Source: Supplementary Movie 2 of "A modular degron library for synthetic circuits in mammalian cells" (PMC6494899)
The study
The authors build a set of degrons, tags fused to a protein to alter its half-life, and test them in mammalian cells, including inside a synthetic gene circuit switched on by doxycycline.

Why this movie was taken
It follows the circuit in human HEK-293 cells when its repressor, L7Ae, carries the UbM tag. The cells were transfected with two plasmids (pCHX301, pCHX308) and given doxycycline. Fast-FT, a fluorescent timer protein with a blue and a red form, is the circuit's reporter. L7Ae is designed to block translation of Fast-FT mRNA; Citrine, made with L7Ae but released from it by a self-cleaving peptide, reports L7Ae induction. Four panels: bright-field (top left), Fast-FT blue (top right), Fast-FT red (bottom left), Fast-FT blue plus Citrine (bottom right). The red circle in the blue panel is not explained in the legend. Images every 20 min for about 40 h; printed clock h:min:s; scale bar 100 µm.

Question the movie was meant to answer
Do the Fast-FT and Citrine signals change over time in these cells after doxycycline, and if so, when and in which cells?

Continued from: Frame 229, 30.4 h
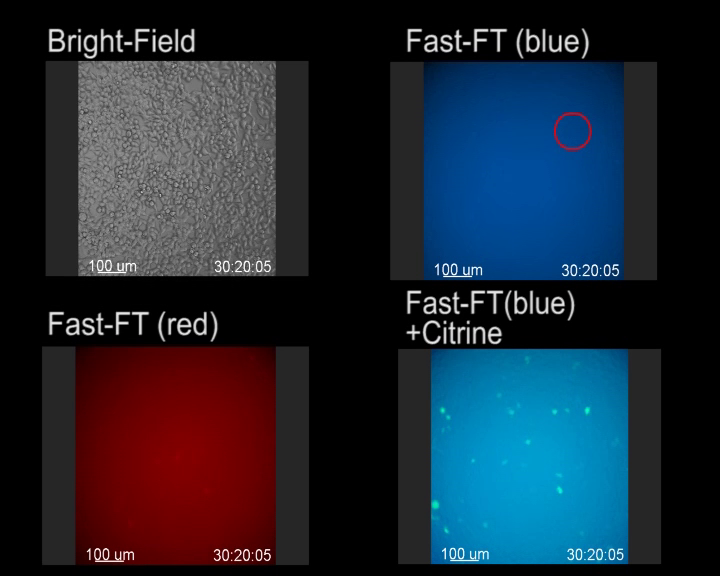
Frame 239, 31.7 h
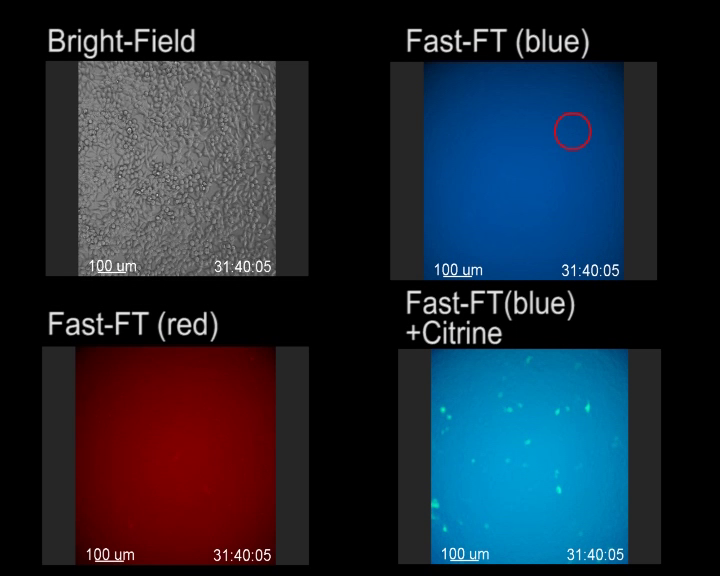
The brighter responding cells keep their Citrine at about the same level from 30 h 20 min to 31 h 40 min, and most of what changes in them is shape. The early responder spreads from a compact oval to a longer, more angular form, and the far-edge cell goes from full and round to irregular and slightly dimmer, perhaps because the same Citrine lies in a thinner, wider body. The dim partner beside the responder's neighbour stays as it was.

Repeated rounding and respreading suggests that these cells remain alive and motile while carrying the circuit. Blue Fast-FT is still undetectable inside the circle and elsewhere. The faint red at the cell nearer the lower edge persists, and no other Citrine-bearing cell gains red, so the block, if that is what keeps Fast-FT down, shows no sign of lifting. The surrounding cells remain crowded, with rounded clusters still standing out beside spread cells, and they show no widespread detachment.

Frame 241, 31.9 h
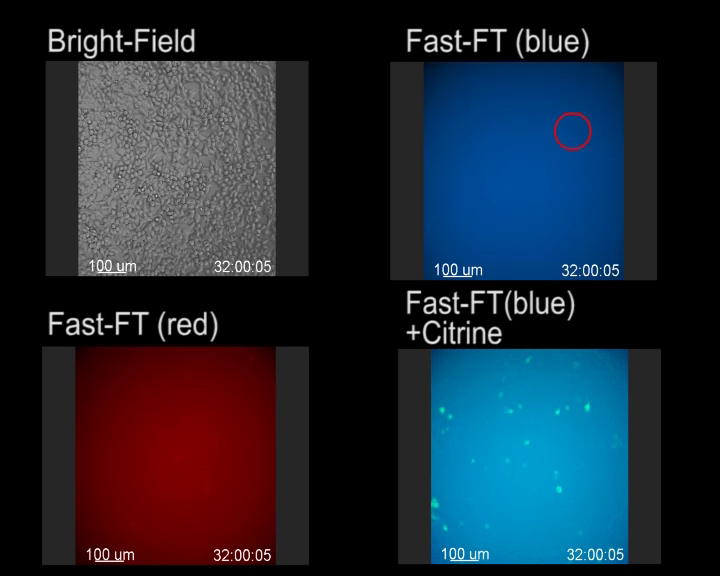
The responding cells hold their Citrine, and so probably their L7Ae output, essentially unchanged from 31 h 40 min to 32 h. The same scattered cells persist with nearly the same shapes, including the early responder, its neighbour's dim partner and the cell nearer the lower edge. Twenty minutes is too short, given Citrine's expected long life, to tell continued synthesis from simple persistence.

No cell shows blue Fast-FT, inside the circle or elsewhere. The blue haze dims slightly across the whole field, which points to illumination or background rather than loss of reporter. The cell nearer the lower edge keeps its faint red and no other Citrine-bearing cell gains any, so nothing suggests that the block is lifting.

Many surrounding cells show crisp, rounded outlines in the same clusters as before. The cells show no evident detachment.

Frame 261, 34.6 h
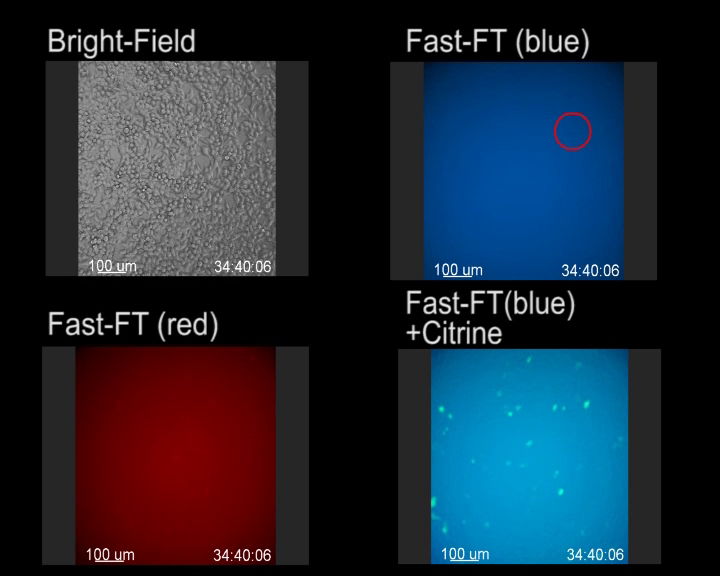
The strongest responding cells keep their Citrine near a plateau from 32 h to 34 h 40 min, so in them L7Ae production has probably continued in balance with loss or its long-lived reporter has simply persisted. A few further weak cells become detectable, and the cells above the centre brighten, so the field as a whole still gains slightly. The early responder and the cell nearer the lower edge stay compact, the central cell is steady, and the far-edge cell narrows as it sits closer to the edge of view.

No cell regains blue Fast-FT, inside the circle or elsewhere. The cell nearer the lower edge keeps its faint red unchanged and no other Citrine-bearing cell gains red. The circuit therefore shows no visible escape from repression, but weak reporter expression would look the same.

Surrounding cells keep rearranging: one rounded cluster near the early responder becomes less distinct, perhaps by respreading or a focus change, while others persist around the open patches. The population remains attached, without widespread loss.

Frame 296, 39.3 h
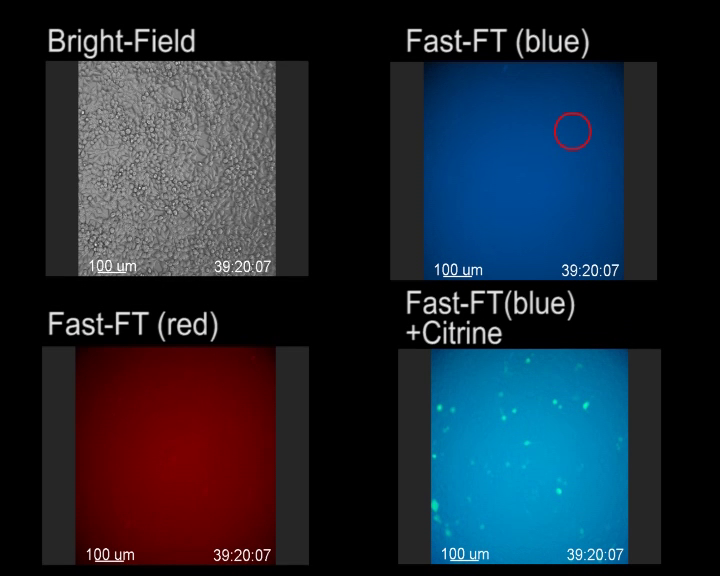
One cell at the top edge now shows Fast-FT blue while the Citrine-bearing cells still show none. From about 36 h its faint blue signal strengthens steadily to 39 h 20 min and takes on an elongated, cell-like form. The combined panel repeats that blue with little or no added Citrine, so this cell appears to make Fast-FT without detectable L7Ae. It may be a late starter still in the window before its repressor builds up, a cell with weak L7Ae output, or an expressing or autofluorescent cell creeping into view.

The other responding cells keep their Citrine with only a slight overall rise, so L7Ae synthesis has either continued in rough balance with loss or slowed behind long-lived Citrine. The early responder stays bright and compact. The paired cells on the far side and those above the centre move farther apart, the far-edge cell rounds up, and another Citrine-bearing cell appears at that edge, probably by migrating into view. A few weaker cells dim, perhaps through dilution, flattening or lower expression.

Blue does not return inside the circle. The faint red persists at the Citrine-bearing cell nearer the lower edge, and no red marks the new blue cell, as expected if its Fast-FT is young.

Surrounding cells narrow the large open patch, probably by migration and division, and more rounded clusters stand out beside it, without widespread detachment.

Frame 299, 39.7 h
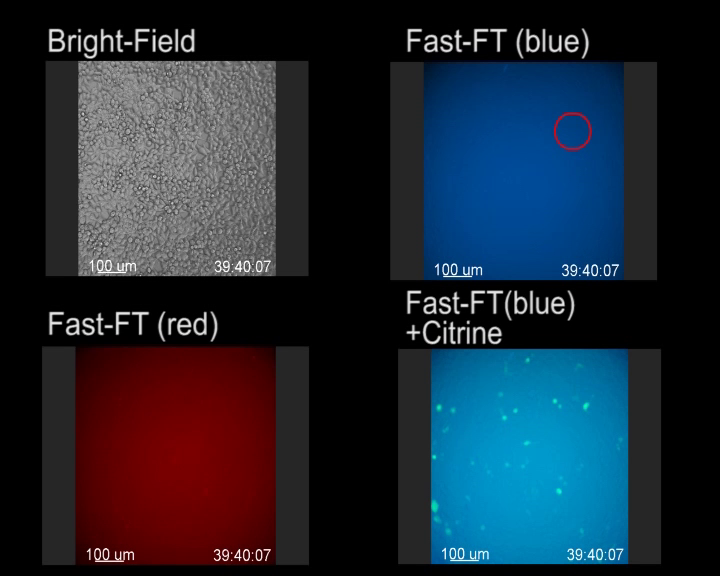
The Citrine-bearing cells end the movie in the same state, while the one blue cell at the top edge holds or slightly gains Fast-FT. Between 39 h 20 min and 39 h 40 min Citrine stays in the same scattered places, with no general rise or fall, and the early responder looks slightly more angular, within its usual shape changes. The elongated blue cell remains distinct and still lacks clear Citrine, so it is probably a real cell making Fast-FT with little L7Ae, though autofluorescence cannot be excluded.

Blue stays undetectable inside the circle. The Citrine-bearing cell nearer the lower edge keeps its faint red. Across the movie, then, the circled cell made a brief Fast-FT pulse, visible from about 2 h 40 min, highest at 4 to 6 h and gone by about 9 h as its Citrine rose. A growing minority of cells turned on Citrine, which kept accumulating overall until about 34 h, the oldest expressers levelling off first. Durable block by accumulated UbM-tagged L7Ae would produce this. In the companion movie of the same tagged Fast-FT without L7Ae, blue and then red cells stay bright to the end, so a failing reporter is a less likely explanation.

The surrounding cells remain attached and crowded, with no clear rearrangement.

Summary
Doxycycline makes these HEK-293 cells produce Fast-FT directly and, one step later by design, L7Ae, which blocks translation of the Fast-FT message. Citrine, made with L7Ae but released from it, reports L7Ae production rather than survival. The UbM tag probably leaves L7Ae fairly stable, so it should accumulate. Cells showed no convincing signal for the first 2 h, which fits the lag of transcription, translation and fluorophore maturation. From about 2 h 40 min the circled cell showed faint Fast-FT blue, highest at about 4 to 6 h and gone by about 9 h, while its Citrine rose throughout. More and more scattered cells then gained Citrine; the oldest expressers levelled off at about 25 to 30 h, and the field as a whole at about 34 h. One Citrine-bearing cell nearer the lower edge showed faint red from about 17 to 18 h to the end, without visible blue. From about 36 h a cell at the top edge gained Fast-FT blue with little or no Citrine. Meanwhile the attached population grew much denser, probably by division and migration.

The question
Yes, both signals change. Citrine changes strongly: no cell stands out at 1 h 40 min, about 5 are clearly positive at 12 h 40 min, 13 at 23 h, 20 at 30 h 20 min and 25 at 39 h 40 min, always a scattered minority, and the summed signal roughly doubles after 23 h. Fast-FT blue changes in few cells: a small pulse in the circled cell, between about 2 h 40 min and 8 to 9 h, and a late rise in one top-edge cell. Red is limited to one Citrine-bearing cell and to specks without Citrine. The loss of blue while Citrine rises is what repression by L7Ae predicts. The companion movies support this: the same tagged Fast-FT without L7Ae, or with an L7Ae plasmid lacking its activator, stays bright to 40 h, and with destabilised L7Ae several cells show a blue pulse that is much brighter and, in some cells, lasts beyond 20 h. A longer-lived L7Ae shutting down Fast-FT earlier fits this order, but each movie is one field of separately transfected cells, so it is strong support rather than proof.

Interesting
Cells sharing one dish became Citrine-positive many hours apart, some from about 3 h and others after 23 h. Uneven plasmid dose or slow induction could cause this; I am confident of the spread, unsure of the cause. A constitutive transfection marker, or a stably integrated circuit, would test it.

The late top-edge cell made blue with little Citrine, although both genes sit on one plasmid. It could be caught in the window before its repressor builds up, have weak L7Ae output, or be autofluorescent; confidence in the signal is fair, in the cause low. Following it for another 5 h would tell, because Citrine should rise and blue fall.

One Citrine-bearing cell kept a faint red signal for over 20 h, while equally bright or brighter Citrine cells had none, so spill-over of Citrine is unlikely. It could be matured Fast-FT leaking through the block or autofluorescence; confidence is low. A spectrum of that cell, or a strain without Fast-FT, would separate these. The red specks at the centre and corner were present within the first hour, had no Citrine partners and dimmed without fully vanishing, so debris or an optical spot is likelier than Fast-FT.

